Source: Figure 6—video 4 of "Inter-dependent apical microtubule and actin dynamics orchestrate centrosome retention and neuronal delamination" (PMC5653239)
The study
The authors use live imaging of chick embryo spinal cord to examine actin and microtubules at the apical ends of neuroepithelial cells, and how newborn neurons detach from the ventricular (apical) surface (delamination).

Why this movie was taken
It is the drug-treated half of a pair; the other half is a DMSO vehicle control. Chick neural tube was electroporated with pCIG-Neurog2, which promotes neuronal differentiation and labels the nucleus green, GFP-GPI (cell membrane, green) and F-tractin-mKate2 (actin, red). Transverse slices were cultured in medium containing taxol (10 µM in the methods, added at the start of imaging), which stabilises microtubules. Cells judged poised to delaminate were followed. Frames are maximum intensity projections of deconvolved widefield stacks, taken every 10 min; the printed clock runs from 0 to 370 min. The narrow right panel appears to be a crop of the right end of the main view, probably the apical end; this is not labelled. No scale bar is visible.

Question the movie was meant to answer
When microtubules are stabilised with taxol, how do actin at the apical end of the cell, the cell's shape and its attachment behave over time?

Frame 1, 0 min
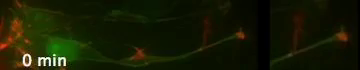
The cell being followed is a newborn spinal cord neuron, still spanning the neuroepithelium just before it would normally delaminate. Its soma, marked by the diffuse Neurog2-reporter and GFP-GPI signal, lies well back toward the basal side. From it a long, thin apical process, outlined by GFP-GPI, runs to a small endfoot where F-tractin is concentrated, presumably at the ventricular surface. This placement fits a cell that has withdrawn its nucleus from the ventricle but kept its apical attachment.

In neuroepithelia generally, such endfeet are joined to their neighbours by cadherin-based adherens junctions backed by an actin cable. In chick spinal cord, delaminating neurons constrict this junctional ring by actomyosin and leave their apical tip behind before the process retracts, and a wheel of centrosomal microtubules lines up with the same actin cable (PMC7892903). Taxol stops microtubules disassembling and remodelling, so the experiment asks whether apical actin can still reorganise and the cell let go when microtubules are held stable.

At the start, the endfoot's F-tractin is compact and the process is continuous and gently bowed, so the cell appears attached. Midway the process fans into two membrane strands, probably the edges of a flattened stretch or an overlapping neighbour. The actin-rich spiky patch there could be local protrusions. The dense actin basally probably belongs to other cells.

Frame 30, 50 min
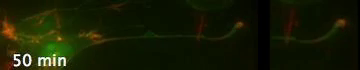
The neuron keeps its apical attachment through the first 50 min in taxol, while its apical actin first builds and then declines. The endfoot's F-tractin peak rises by about 40% to 20 min, then falls by about 40% by 50 min, although GFP-GPI there changes little. It stays concentrated in the endfoot, with no constricted neck or sign of a shed tip, and the soma remains basal.

The process first straightens between 20 and 40 min. Then, within one 10 min interval, its apical stretch bends into a hook just behind the endfoot. A process pulled taut between two anchors should stay straight, so the bend suggests slack or local compression. Stabilised microtubules, which often form long bundles under taxol, might be buckling or pushing inside it, but shifting of neighbouring tissue could also do this.

The mid-process spikes shrink to a single small projection by 20 min and are gone by 30 min, while the two membrane strands beneath them close into one GFP-GPI-lined swelling. This favours local, short-lived protrusions on a stretch that can widen and narrow. F-tractin around the soma also keeps rearranging, so taxol has not frozen actin generally.

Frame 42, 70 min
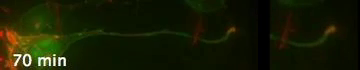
The neuron is still attached apically at 70 min, but its process is now curved along much of its length. The hook behind the endfoot deepens by 60 min, and by 70 min a shallow wave runs through the middle of the process, which had been nearly straight. The endfoot edges toward the soma, more than the neighbouring actin-rich streak does, yet the soma moves basalward by about as much. The cell's ends are therefore hardly closer together, so overall shortening does not account for the bends. Compression or growth within the process, perhaps from stiff, taxol-stabilised microtubules, could bend it, although uneven tissue movement or slice relaxation remains possible and microtubules are not labelled here.

F-tractin stays concentrated in the endfoot without brightening, and there is no clear pinched neck or shed tip, so the small displacement is not evidence of release. Where the process leaves the soma, the F-tractin patch flattens by 60 min and largely disperses by 70 min, and the mid-process membrane swelling also flattens. Actin and membrane outside the endfoot therefore remain dynamic in taxol.

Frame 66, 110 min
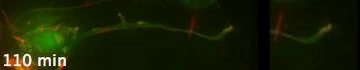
The neuron still holds its apical contact at 110 min, and its endfoot shows no progress toward pinching off. F-tractin there spreads from a compact spot into a short, thick band along the tip of the process by 80 min and keeps that form. The apparent slight compaction at 70 min was therefore not the start of sustained constriction.

The process keeps changing shape: its bends flatten at 80 min, then a broad arch forms and the hook behind the endfoot deepens again by 100 to 110 min. This reversibility suggests fluctuating load on a still-flexible process, perhaps resisted by stabilised microtubules. The neighbouring actin-rich streak now drifts somawards more than the endfoot does, strengthening tissue movement as a contributor.

Small projections appear along the process at 90 min, and at 110 min a longer one stands out midway, tipped with membrane and some F-tractin. Actin around the soma also rearranges into scattered patches, so protrusive activity persists in taxol without detachment.

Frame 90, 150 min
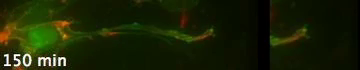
The neuron shortens as its endfoot moves toward the soma, making its apical attachment less certain, yet it shows no clear sign of pinching off. The tip advances about twice as far as the neighbouring actin-rich streak, while the soma shifts slightly basalward, so tissue drift alone no longer explains the movement. The tip could be losing its hold, or an intact junction could be dragged inward; the ventricular surface is not labelled.

The process first bends further, into a U-shaped hook at 130 min, which then opens as the endfoot keeps moving. GFP-GPI in the terminal stretch roughly doubles, far more than in the endfoot, as if membrane were gathering in a shorter, thicker process, though overlap could add signal. From 140 min it outlines separate strands. These could be edges of a widened, flattened process, membrane folds or an overlapping neighbour; bundled microtubules may be splaying it, though this is a guess.

F-tractin spreads back from the endfoot along the terminal stretch by 150 min, leaving membrane-rich projections at the tip, the opposite of a tightening ring. Strong F-tractin patches also build up on both sides of the soma from 130 min, while the midway projection disappears.

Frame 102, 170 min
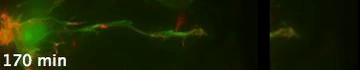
The neuron's endfoot pulls back again and then stalls, leaving its apical attachment in doubt, still without any sign of pinching off. From 150 to 160 min it moves clearly somaward while the neighbouring actin-rich streak barely shifts, so local slippage or inward dragging fits better than tissue drift. By 170 min the tip has held its place although the soma continues basalward. The ring-like outline at 160 min becomes a ragged tuft with fine projections, and its F-tractin looks weaker and more spread. No fragment is visible beyond it.

The separate strands close up into one arched process at 160 min, favouring reversible flattening or folding. By 170 min the sharp bend behind the endfoot has straightened and a thin stretch links two thicker, membrane-rich segments. That suggests stretching or uneven redistribution of contents, not abscission, as it lies far behind the tip. F-tractin apical to the soma thins to a streak, while dense F-tractin spreads basally, possibly in overlapping cells.

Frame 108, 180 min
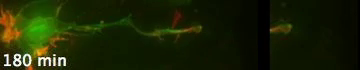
The neuron's endfoot gathers itself again: the ragged tuft becomes a small, rounded knob outlined by GFP-GPI, with F-tractin now concentrated in it and along the short stretch behind. This reverses the spreading seen at 170 min, so apical actin can still reorganise within 10 min in taxol. The knob could be a reforming contact or the rounded tip of a process losing its hold. No narrowing neck or separated fragment is visible, so abscission is not shown.

The tip moves slightly somaward, by little more than the neighbouring actin-rich streak, so tissue drift may explain most of this step. Meanwhile the soma moves back apically, undoing part of its basalward shift. With its ends closer together, the process sags again in its thin stretch, which supports reversible slack rather than abscission there.

The F-tractin spot midway disperses, while dense F-tractin appears beside the soma, possibly in overlapping cells.

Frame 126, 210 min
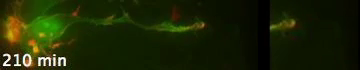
The neuron's endfoot stops retreating, regains a little ground apically and begins to enrich actin again. The tip barely moves at 190 min, then edges outward by 200 min and holds there, which argues against continuous withdrawal. The neighbouring actin-rich streak does not follow, so tissue drift alone is unlikely. A retained contact could be pulling it back, or stiff stabilised microtubules could be pushing it, but neither is shown.

The endfoot stays a rounded knob with fine projections around it and no pinched neck or shed fragment. Its F-tractin peak rises by about half from 180 to 210 min, roughly twice the rise in GFP-GPI there, so this is probably actin gathering rather than focus alone. Just apical to the thin stretch, F-tractin gathers at 190 to 200 min and then disperses as the membrane there splays into strands by 210 min, repeating the earlier reversible widening.

The soma advances clearly apically between 190 and 200 min, and by 210 min its membrane tapers into the process. The basal F-tractin cluster shifts the same way but less, so the soma is probably moving partly relative to its surroundings.

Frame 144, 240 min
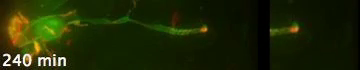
The neuron's endfoot holds its regained position while its apical actin condenses. At 220 min the endfoot is a knob with a fine side projection. By 230 min most projections have gone and F-tractin rims a small ring-like outline, which by 240 min becomes a compact, bright spot with GFP-GPI beside it. The F-tractin peak rises by about two thirds from 210 min, more than twice the proportional rise in GFP-GPI, and its spot narrows, but the endfoot's membrane outline does not visibly narrow. Actin is thus being concentrated within the endfoot, which could be early ring contraction or new assembly, without measurable constriction of the cell there. No thin neck or shed fragment is visible.

The tip barely moves while the neighbouring actin-rich streak stays put, which weakens the case for ongoing withdrawal. Just behind the tip, the splayed strands draw together into a smoother, straighter process, again showing that widening is reversible. A projection reappears midway by 240 min.

Actin-rich protrusions extend from the apical side of the soma from 230 min, and the basal F-tractin mass opens into an irregular arc, possibly in neighbouring cells. Actin thus stays dynamic in taxol.

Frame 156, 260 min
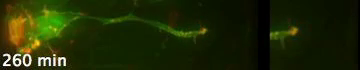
The neuron fails to carry its apical compaction through to release. F-tractin is still tightly gathered in the endfoot at 250 min, with GFP-GPI curving around it, but by 260 min it looks weaker and less rounded, and a membrane-rich projection has grown from the process just behind the tip. The tightening seen up to 240 min was therefore at most a partial or transient contraction. The tip scarcely moves, with no thin neck or shed fragment, so the cell is neither visibly abscising nor withdrawing, although its junction is not labelled.

The process relaxes its midway kink into a smoother arch while its dip behind the endfoot deepens slightly, consistent with persistent slack between ends that stay nearly the same distance apart. The midway projection largely disappears by 250 min.

Actin-rich protrusions on the apical side of the soma thin into fine branches at 250 min, then give way to a smooth membrane taper at 260 min. Local actin turnover continues, apparently without producing detachment.

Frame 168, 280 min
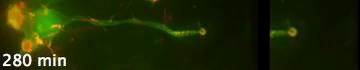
The neuron reorganises its apical actin again, from an irregular tuft into a ring, while staying extended. By 270 min the endfoot is a rounded knob and the projection just behind it has gone. By 280 min F-tractin and GFP-GPI together rim a small ring with a dim centre. This could be the apical actin ring seen partly end-on, or a swollen tip with cortical actin. An open centre does not suggest a ring constricting to closure. The process narrows just behind it but remains continuous, with no shed fragment, and the tip barely moves, so neither abscission nor withdrawal is evident.

The dip behind the endfoot flattens by 270 min and the midway kink eases by 280 min, as the soma shifts slightly basalward, probably taking up slack. F-tractin gathers into a bar on the soma's apical side and a streak in the proximal process. Basal actin-rich bodies round up, probably neighbouring cells.

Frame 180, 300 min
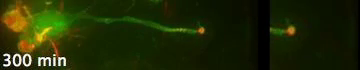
The neuron gathers apical actin once more without letting go. The open ring seen at 280 min fills in by 290 min, and by 300 min F-tractin dominates a compact spot, its peak up by over 40% since 280 min. GFP-GPI in the endfoot neither brightens nor narrows meanwhile, so a change of tilt or focus is an unlikely explanation. This fits actin assembly or accumulation inside an endfoot of unchanged size, and earlier enrichment reversed. Just behind it, F-tractin drops at 300 min while GFP-GPI runs through unbroken. The terminal stretch becomes slimmer but stays continuous, with no shed fragment. The tip shifts slightly somaward and then partly back, so withdrawal is not evident.

The dip behind the endfoot largely flattens by 290 min and stays shallow, while the midway bend persists. Meanwhile the soma lengthens along the cell's axis and spreads apically into the process, perhaps taking up membrane or slack. The F-tractin streak in the proximal process disperses by 290 min. F-tractin beside the soma becomes a bright curved band by 300 min, and an actin-rich strand strengthens nearby, possibly from a neighbour. Actin turnover thus continues in taxol.

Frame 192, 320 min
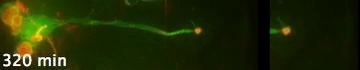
The neuron's soma moves clearly basalward in both 10 min steps, while its endfoot pulls somaward mainly before 310 min and then almost stalls. The neighbouring actin-rich streak hardly moves, so tissue drift does not readily explain the tip's step. It remains small beside the soma's shift, however, and is not clear withdrawal.

As the soma recedes, its apical side draws out into a long GFP-GPI-lined taper and the midway bend flattens by 320 min, consistent with slack being taken up there. Yet the dip behind the endfoot deepens, so load is not relaxing evenly along the process. Stiff, stabilised microtubules might hold that local bend, but this is a guess.

The endfoot stays compact and F-tractin-rich, with GFP-GPI capping it at 310 min and a fine projection beside it at 320 min. Just behind it the process stays poor in F-tractin and looks slightly narrower, but GFP-GPI there is undiminished and continuous with the endfoot, so this is not an abscission neck. F-tractin in the terminal process fades further by 320 min, so actin still redistributes without release.

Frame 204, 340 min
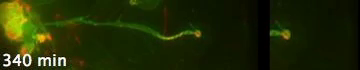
The neuron keeps its apical end in place while its soma separates more sharply from the process, so the cell lengthens rather than retracting into the body. By 330 min the long apical taper has been replaced by a rounder soma and a thin proximal process. By 340 min the soma has moved further basalward and narrowed along the cell's axis, its junction with the process now faint and partly obscured by overlapping actin-rich bodies.

The dip behind the endfoot eases slightly at 330 min, then deepens markedly by 340 min although the ends are no closer. Slack from approaching ends cannot explain this bend; the process may have gained length from the former taper, or stabilised microtubules may be pushing within it. F-tractin returns to this bend, and short-lived projections appear midway.

The actin enrichment in the endfoot is already reversing: its F-tractin peak falls by about a quarter from 320 min while GFP-GPI falls only slightly, and by 340 min F-tractin again rims a dimmer centre. The endfoot shifts slightly sideways with the bend but does not withdraw. No shed tip is visible.

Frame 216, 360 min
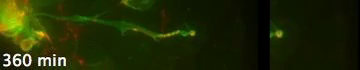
The neuron's endfoot steps somaward between 340 and 350 min and then stalls, so it still shows no sustained withdrawal. The neighbouring actin-rich streak stays put during that step, which argues against simple tissue drift, though the ventricular junction is unlabelled. By 360 min the knob is smaller and F-tractin less dominant, with GFP-GPI outlining a small ring. A membrane-rich, F-tractin-poor segment sits just behind it but remains continuous with it, so neither progressive constriction nor a shed tip is evident.

The bend behind the endfoot travels somaward, sharpening into a kink with a small spur by 360 min, while the midway process swells and grows side projections. Membrane or contents may be shifting along the process, with stabilised microtubules possibly resisting its shortening. F-tractin stays strung along the terminal stretch.

The proximal process again traces into the crowded basal mass, so its faintness at 340 min was probably not a break. The soma's edge is now hard to distinguish, and a rounded F-tractin-rimmed body beside it is probably another cell.

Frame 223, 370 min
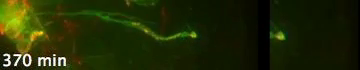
The neuron ends the movie still extended, with a wedge-shaped endfoot rather than a pinched-off or retracting one. Between 360 and 370 min its small ring-like tip becomes this wedge, in which GFP-GPI now outweighs F-tractin more than at any earlier time, and edges slightly apically while the neighbouring actin-rich streak stays put. The segment just behind is still membrane-rich and poor in F-tractin, but GFP-GPI is unbroken through it and it is not narrowed, so it does not look like a site of constriction.

The sharp kink relaxes into a smooth curve, its spur disappears and the midway process arches further. The swelling there gives way to separate strands, as at 150 and 210 min; reversible flattening remains possible, but one strand may be an overlapping process. F-tractin regroups there and near the soma, where the rounded body loses its compact outline.

Over 370 min in taxol, this neuron repeatedly gathers apical actin without visible abscission or sustained withdrawal. Stabilised microtubules may block productive constriction or retraction, but one cell cannot show that, and junctional attachment remains unproven.

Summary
A newborn chick spinal cord neuron normally constricts its apical actomyosin ring, leaves its tip behind and retracts its process (PMC7892903). Here, in taxol, the Neurog2-expressing neuron kept an apical process and endfoot throughout, without visible abscission. Endfoot F-tractin rose to 20 min, fell by 50 min and spread back along the process by 150 min, leaving a ragged tuft at 170 min. It then gathered twice, peaking at 240 to 250 and 300 to 320 min, with an open ring at 280 min between. By 370 min it was weak relative to GFP-GPI. From 300 min F-tractin was scarce just behind the endfoot, but membrane ran through unbroken.

The process bowed, hooked, straightened and splayed. The cell shortened by about 17%, soma to tip, between about 50 and 300 min, while GFP-GPI increased in the terminal stretch, then lengthened again as the soma moved basally. The tip outran the neighbouring actin-rich streak between 110 and 160 min but had regained that lead by about 280 min, so much of its net shift may be tissue drift. The streak is an imperfect reference: its identity is unknown and it changes from a patch to a thin line at 260 to 280 min.

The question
Partly. In taxol, apical actin still reorganises: F-tractin rises well beyond GFP-GPI in both episodes, so focus alone is unlikely. The endfoot's membrane outline does not visibly narrow, however, and each enrichment reverses. Actin gathers, but the endfoot is not seen to constrict, and no neck or shed tip appears. In the DMSO companion movie, one process end gathers F-tractin in a compact spot from about 140 to 310 min, without reopening into a clear ring, then fades. In another DMSO movie from the study, GFP-GPI shows a process end parting from its tip by about 240 to 260 min, a gap never seen here. Endfeet also shift somaward in DMSO, so that movement is not specific to taxol. This is compatible with stabilised microtubules preventing productive constriction or retraction, but rests on single cells; microtubules, junctions and the ventricular surface are unlabelled, and this cell might have delaminated later. Frames 0, 150, 240, 280, 300 and 370 min show this best.

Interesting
1. F-tractin in the endfoot rises, opens into a ring and rises again while the membrane outline keeps its size. Contraction may start but fail, or actin may simply assemble and disperse. I am confident of the changes, not of contraction. In earlier work, myosin activation contracted apical endfeet without being sufficient for detachment (PMC7892903). Three-dimensional imaging with myosin and N-cadherin reporters, with and without myosin inhibition, would test this.

2. The process shows separate strands at 0 to 10 min as well as around 150, 210 and 370 min; the first three episodes reverse. Since taxol was added only at the start of imaging, the first splaying probably does not need prolonged treatment. Flattening, folding or overlap could all produce it; confidence is low to moderate. Tubulin labelling in sparse cells, compared with DMSO, could decide.

3. Bends form when the cell's ends are no closer, at 50 to 70 and 330 to 340 min. Internal pushing or membrane transfer from the soma might cause them; the bends are clear, their cause a guess. Laser-cutting the process, with tubulin imaged, would show whether it is under compression or tension.

4. Fine projections recur at the endfoot to the end. Newborn neurons normally reduce lateral endfoot protrusions before delaminating, and these depend on actin rather than microtubule dynamics (PMC8995095). Whether these are the same structures is a guess; WAVE1 imaging would test it.

